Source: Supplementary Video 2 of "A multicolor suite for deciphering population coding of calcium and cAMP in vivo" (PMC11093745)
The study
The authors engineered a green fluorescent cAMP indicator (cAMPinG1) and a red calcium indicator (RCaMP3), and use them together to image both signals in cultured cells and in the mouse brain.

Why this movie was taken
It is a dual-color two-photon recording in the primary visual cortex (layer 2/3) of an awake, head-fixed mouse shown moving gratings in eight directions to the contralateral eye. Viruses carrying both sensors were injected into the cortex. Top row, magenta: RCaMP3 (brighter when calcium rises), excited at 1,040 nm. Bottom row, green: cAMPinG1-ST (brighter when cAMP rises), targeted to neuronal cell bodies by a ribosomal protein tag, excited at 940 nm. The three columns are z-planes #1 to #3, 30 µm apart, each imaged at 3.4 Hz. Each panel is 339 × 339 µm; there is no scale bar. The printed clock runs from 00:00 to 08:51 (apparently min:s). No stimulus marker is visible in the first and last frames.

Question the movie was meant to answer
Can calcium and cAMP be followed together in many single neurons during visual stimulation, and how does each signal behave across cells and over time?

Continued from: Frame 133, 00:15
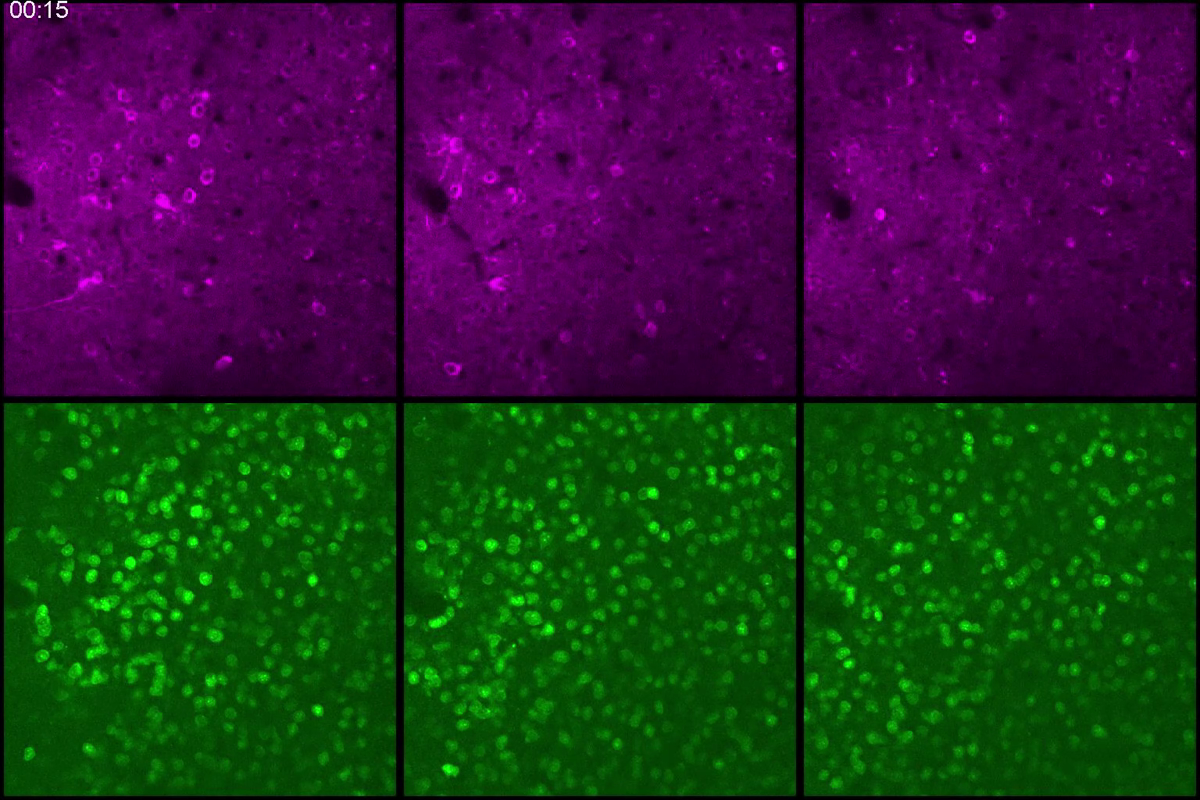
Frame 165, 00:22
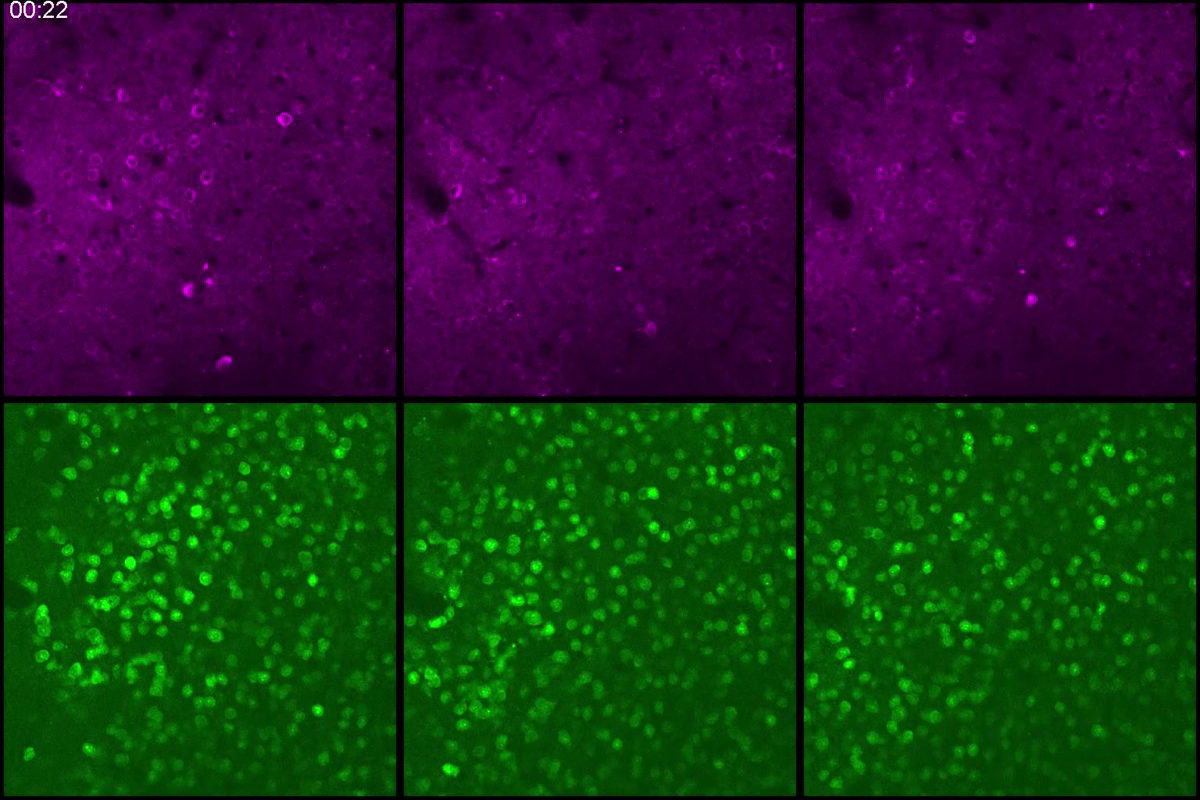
The second shared wave has run its course: it strengthened just after 00:15, held until about 00:18, then ebbed over the next one to three seconds as RCaMP3 fell in the neuropil of all three planes. It lasted a few seconds, like the first, which supports repeated grating drive without excluding arousal. Both waves were strongest beside the vessel, perhaps reflecting retinotopic input or denser expression there.

Within the wave, neurons kept different schedules. The plane #2 soma and its radiating processes faded with the neuropil, while several plane #1 somata near the dark gap brightened late and outlasted it, probably through later or prolonged firing. After the wave, a small plane #1 group lit up by 00:21, then a lone ring-shaped cell there and a plane #3 soma by 00:22, so spiking does not require strong shared drive.

cAMP accumulates in newly recruited cells. Nearly one soma in ten is now at least 15% above its starting cAMPinG1-ST level. A plane #2 soma away from the vessel, calcium-bright in this wave, gains roughly half. The plane #1 soma that rose after the first wave holds its plateau, probably through renewed firing and slow phosphodiesterase clearance.

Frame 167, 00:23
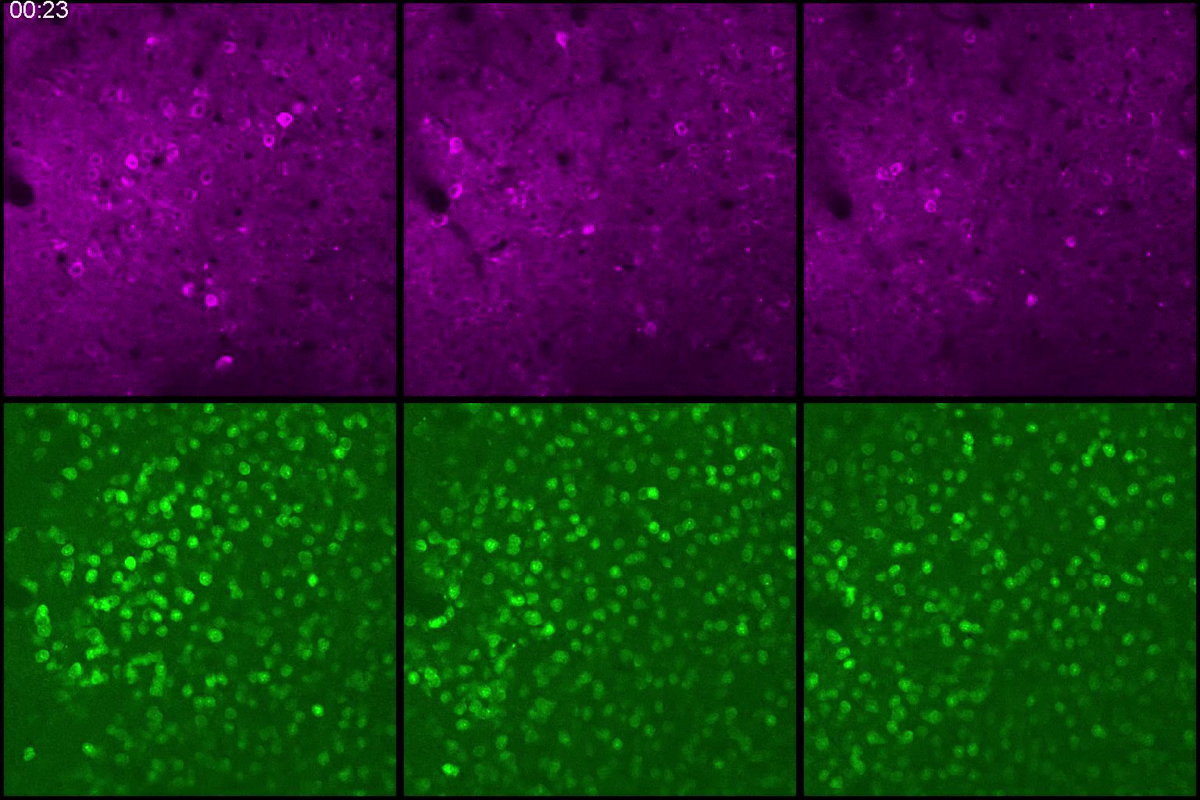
A third shared wave of activity is arriving, about eight or nine seconds after the second. RCaMP3 rises in the neuropil of all three planes within about a second, again most on the vessel side, while the vessels stay dark. Three onsets at roughly similar spacing strengthen the case for repeated grating presentations, although no stimulus marker confirms it.

The wave recruits selected neurons. In plane #1, the lone ring-shaped cell brightens further and a neighbour joins it, a soma lights up beside the small active group, and another does so nearer the vessel. Separate somata in plane #2 and a loose cluster in plane #3 also respond, probably because this input suits their tuning. Meanwhile several plane #1 ring cells and the bright plane #3 soma dim, so calcium is being cleared there even as the surrounding neuropil becomes active.

cAMPinG1-ST does not jump with this onset, but the somata that brightened after the first two waves stay high. Calcium marks the present input here, while cAMP still carries a trace of the last two.

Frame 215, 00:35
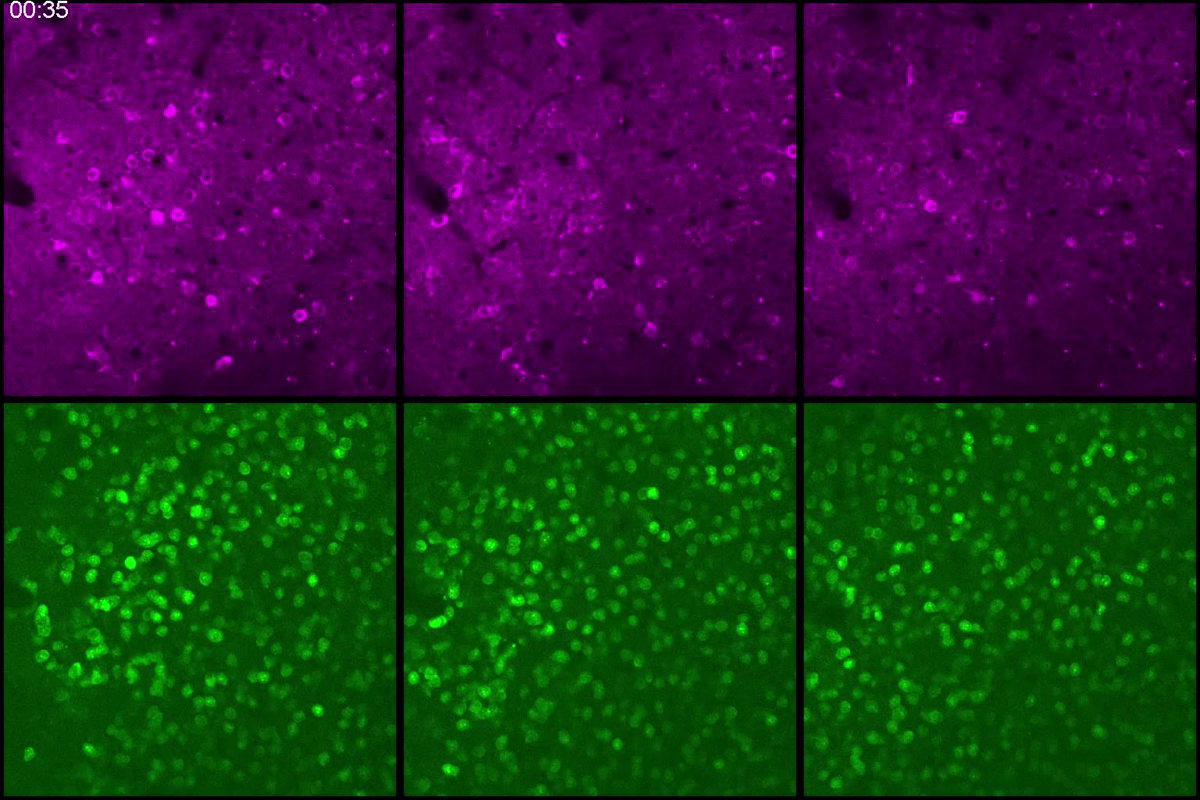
The third shared wave peaked near 00:25, then collapsed into a lull by 00:30, before a fourth began at about 00:31. RCaMP3 rises and falls together in the neuropil of all three planes. Three successive onsets about eight seconds apart now favour repeated gratings over chance arousal bursts; the first wave came about eleven seconds before the second and fits this rhythm less well.

Cell by cell, the two waves recruit overlapping but different ensembles. In plane #1, one soma is bright at 00:25–00:27, fades, and returns at 00:35 with a neighbour that was inconspicuous before. The soma farther from the vessel that was bright at 00:23 does not return. Different grating directions could select these sets.

The twice-recruited soma holds cAMP about 70% above its start, through both calcium lulls. The recurrent plane #2 soma climbs step by step with each wave to more than double. Another plane #1 soma fires once near 00:25, and its cAMP rises about 40% by 00:35, well after calcium has gone. Conversely, a plane #1 ring cell quiet since about 00:14 loses roughly a quarter. These courses suggest that cAMP sums each neuron's recent calcium, probably through cyclases outpaced only slowly by phosphodiesterases.

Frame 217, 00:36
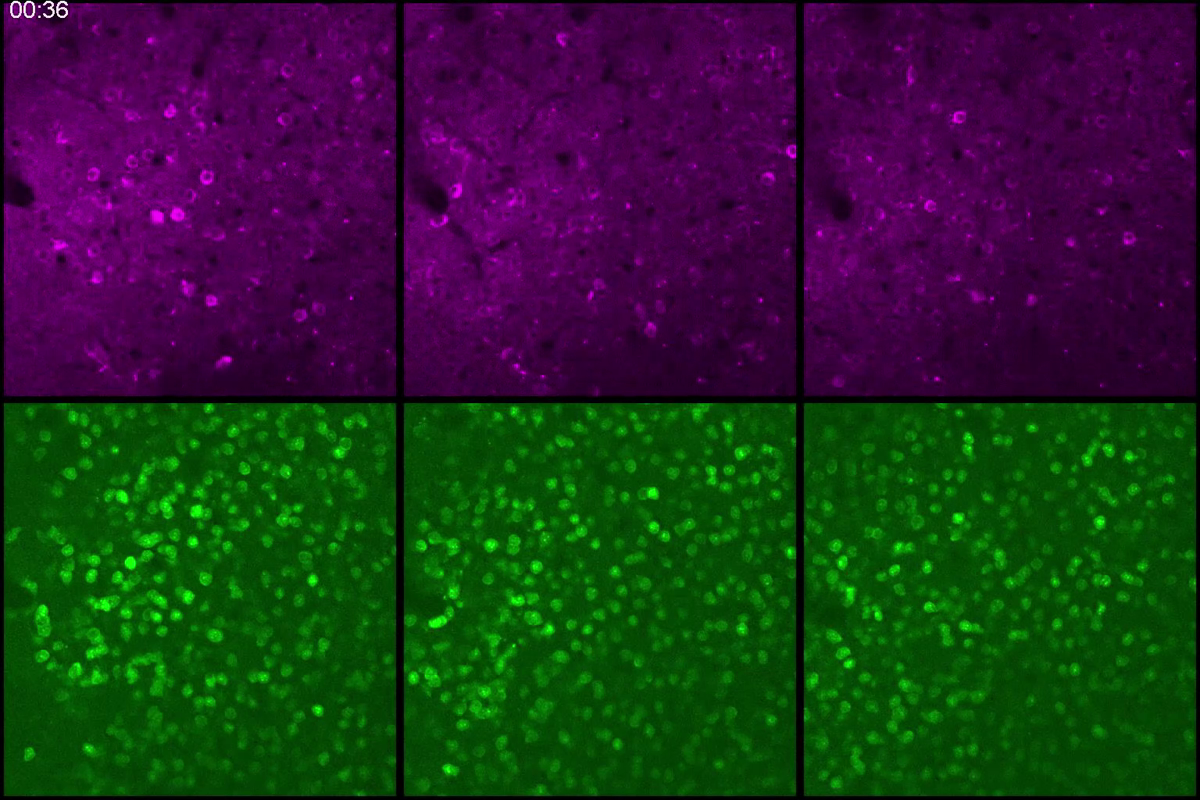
The fourth wave is already ebbing between four and five seconds after it began, a duration close to that of the earlier ones, which again suits brief repeated visual drive. RCaMP3 falls within about a second in the neuropil of all three planes, so calcium is probably being cleared from many fine dendrites and axons as shared input weakens.

Somata part ways as the wave fades. In plane #1, the ring-shaped cell far below the vessel that had just lit up dims sharply, as do several others, suggesting only a short spike burst. The adjacent pair in the same plane, including the twice-recruited soma, stays bright, probably through continued firing or slower calcium clearance. A ring-shaped cell just beyond that pair brightens against the decline, so it has probably just fired on its own later schedule.

cAMPinG1-ST shows no new change in this half-second. The cells with raised cAMP keep it while calcium is being cleared around them, as their slower turnover predicts.

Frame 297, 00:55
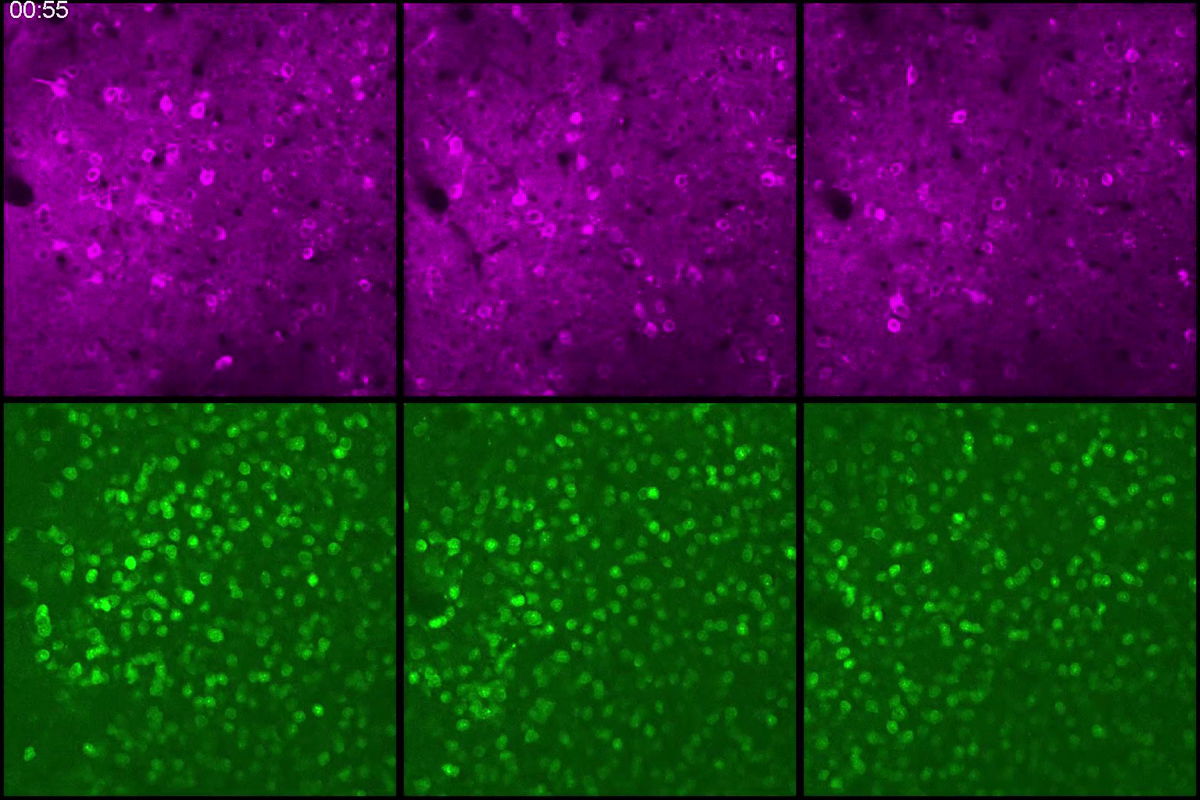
The visual network keeps its roughly eight-second rhythm, but its last two waves ride on a raised baseline. RCaMP3 in all three planes rises at about 00:39 and falls by 00:43, rises again at 00:47 and builds until 00:51, eases only partly by 00:54, then climbs to its highest level so far at 00:55. Repeated gratings fit the timing. The incomplete recovery suggests added gain; locomotion raises excitatory responses to gratings in mouse visual cortex (PMC5030095), but no behaviour is shown here.

Recruitment remains selective. The plane #2 cells beside the vessel that fire at 00:42 are quiet by 00:45, whereas a soma farther from it lights up by 00:48 and stays bright. One plane #3 soma fires near 00:50, dims, and fires again at 00:55 together with a neighbour.

cAMP is being redistributed among neurons. About one soma in seven now stands at least 15% above its starting cAMPinG1-ST level, and about one in eleven stands as far below it, once a small common dip is set aside. The plane #1 soma that fired once near 00:25 has returned to its starting cAMP, so its response lasted about half a minute, while newly active cells in planes #1 and #2 are rising.

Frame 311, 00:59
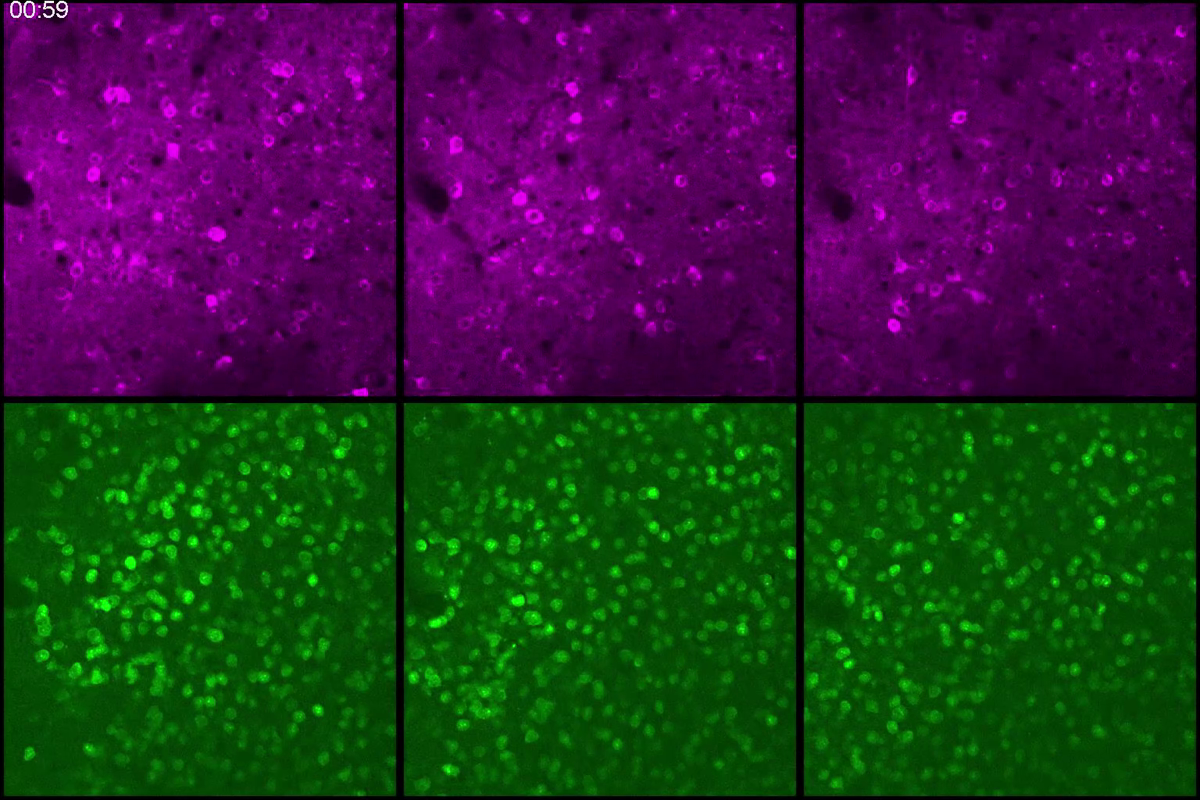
The strongest wave so far has passed its peak. RCaMP3 in the neuropil tops out near 00:57, then drops by 00:59 in all three planes, about four seconds after this wave began, which again fits a brief repeated stimulus.

The neurons carrying the activity have partly changed. In plane #1, several somata that were bright at 00:55 dim, while a pair away from the vessel brightens by 00:56 and another pair by about 00:58. In plane #2, a ring-shaped cell and a neighbouring soma brighten by 00:57 and outlast the neuropil decline, probably through continued spiking or slower calcium clearance.

cAMP is rising again in cells that have fired in these last waves. The central plane #1 soma, whose cAMPinG1-ST had sagged after its calcium fell around 00:40, recovers to more than half above its start, and a small neighbour rises with it. The soma bright with both sensors, whose cAMP had come down from the display ceiling, also begins to recover a few seconds after renewed firing. Over this minute, about two thirds of the most calcium-active tenth of somata gained at least 15% in cAMP, against about a sixth of the least active half.

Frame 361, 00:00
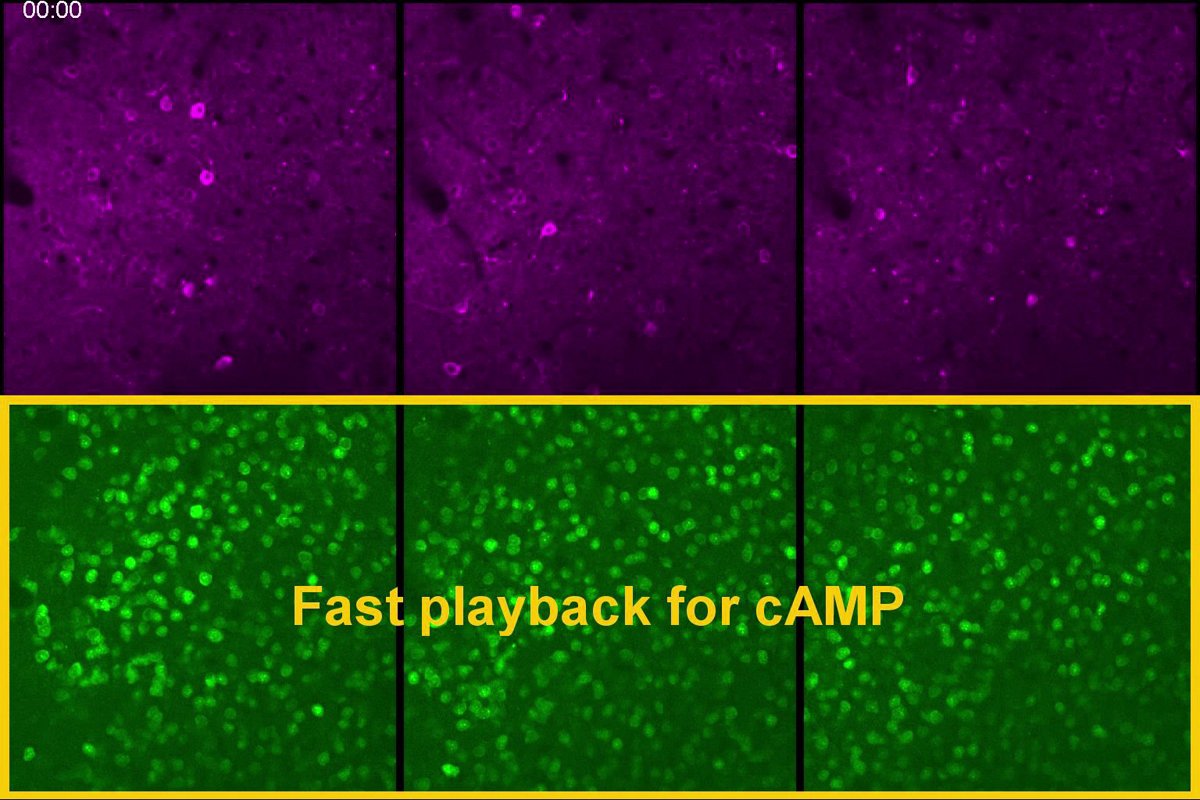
The neurons have not suddenly fallen silent. The recording has jumped back to an early, quiet moment, now in fast playback for cAMP, so the drop in RCaMP3 neuropil signal and the loss of the late 00:59 ensemble are not calcium clearance. The sparse active somata resemble those at the first pass's start, but not exactly: a second plane #1 soma and the ring-shaped plane #2 cell at the far edge are brighter here. This pass may therefore begin at a slightly different moment, despite the same printed 00:00.

The jump allows a comparison across about a minute of activity. The overall pattern of cAMPinG1-ST somata not hidden by the caption is similar at both times, so the waves caused no uniform population-wide cAMP rise. Single cells, however, differ by a fifth or more in both directions, reflecting the cell-by-cell changes just seen. The plane #1 soma bright with both sensors was dimmer in cAMP at 00:59, after a long period of reduced calcium, which fits cAMP falling once firing slackens.

The faster view suits cAMP, whose level reflects cyclase and phosphodiesterase activity integrated over many seconds.

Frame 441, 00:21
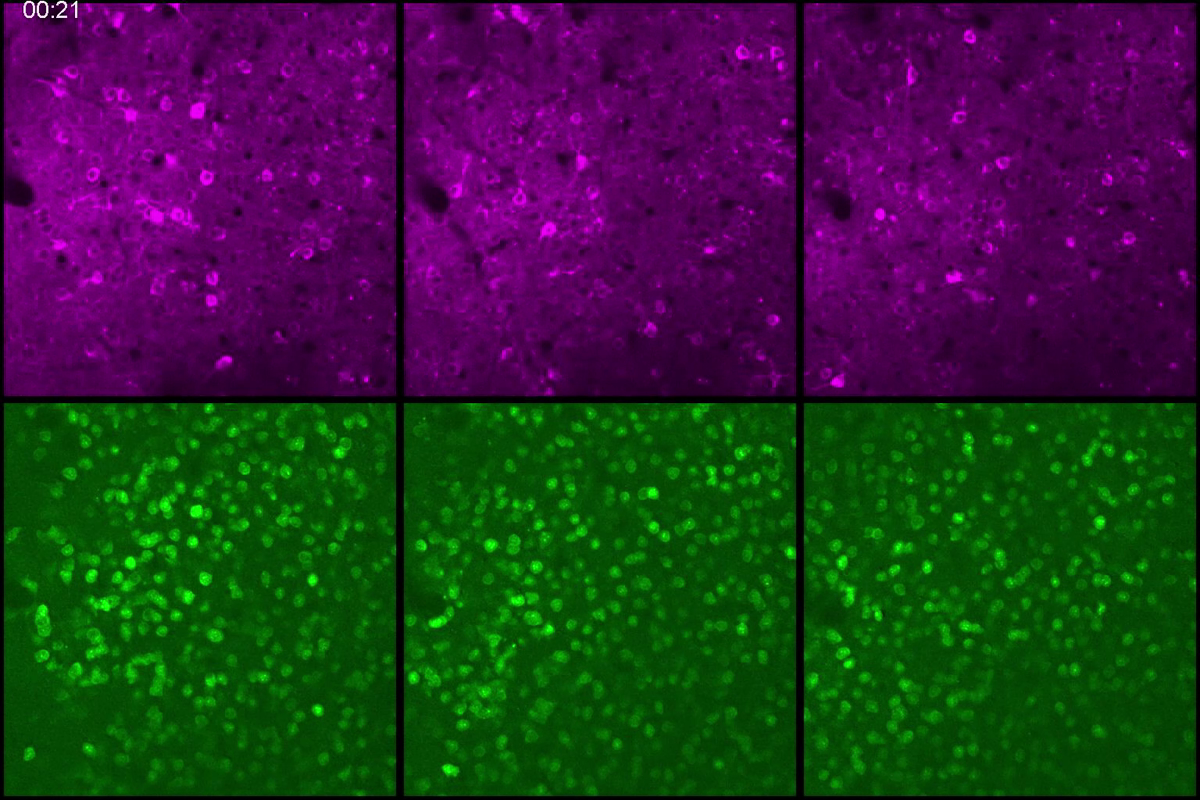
By 00:21 the visual network is far more active than at the opening moment, yet somatic cAMP has barely shifted, because the activity has only just begun. RCaMP3 is higher in the neuropil of all three planes, strongest beside the vessel in plane #1, and many ring-shaped somata have joined. The active cells match those of the first shared wave, printed as 00:06 in the first pass. The fast clock therefore runs about 15 seconds ahead, and this pass seems to have begun about 15 seconds earlier in the recording. During those seconds the neuropil was almost flat, with only sparse somata active.

The active set has turned over since the opening. In lower plane #1, a stacked pair is now bright where a nearby cluster has faded, while the lowest bright soma persists, as before.

Nearly all cAMPinG1-ST somata stay within 15% of their opening level. The first pass showed why: cAMP follows calcium by several seconds, and this wave is only about three seconds old. The plane #1 soma bright with both sensors is still near the display ceiling, so it cannot report a rise.

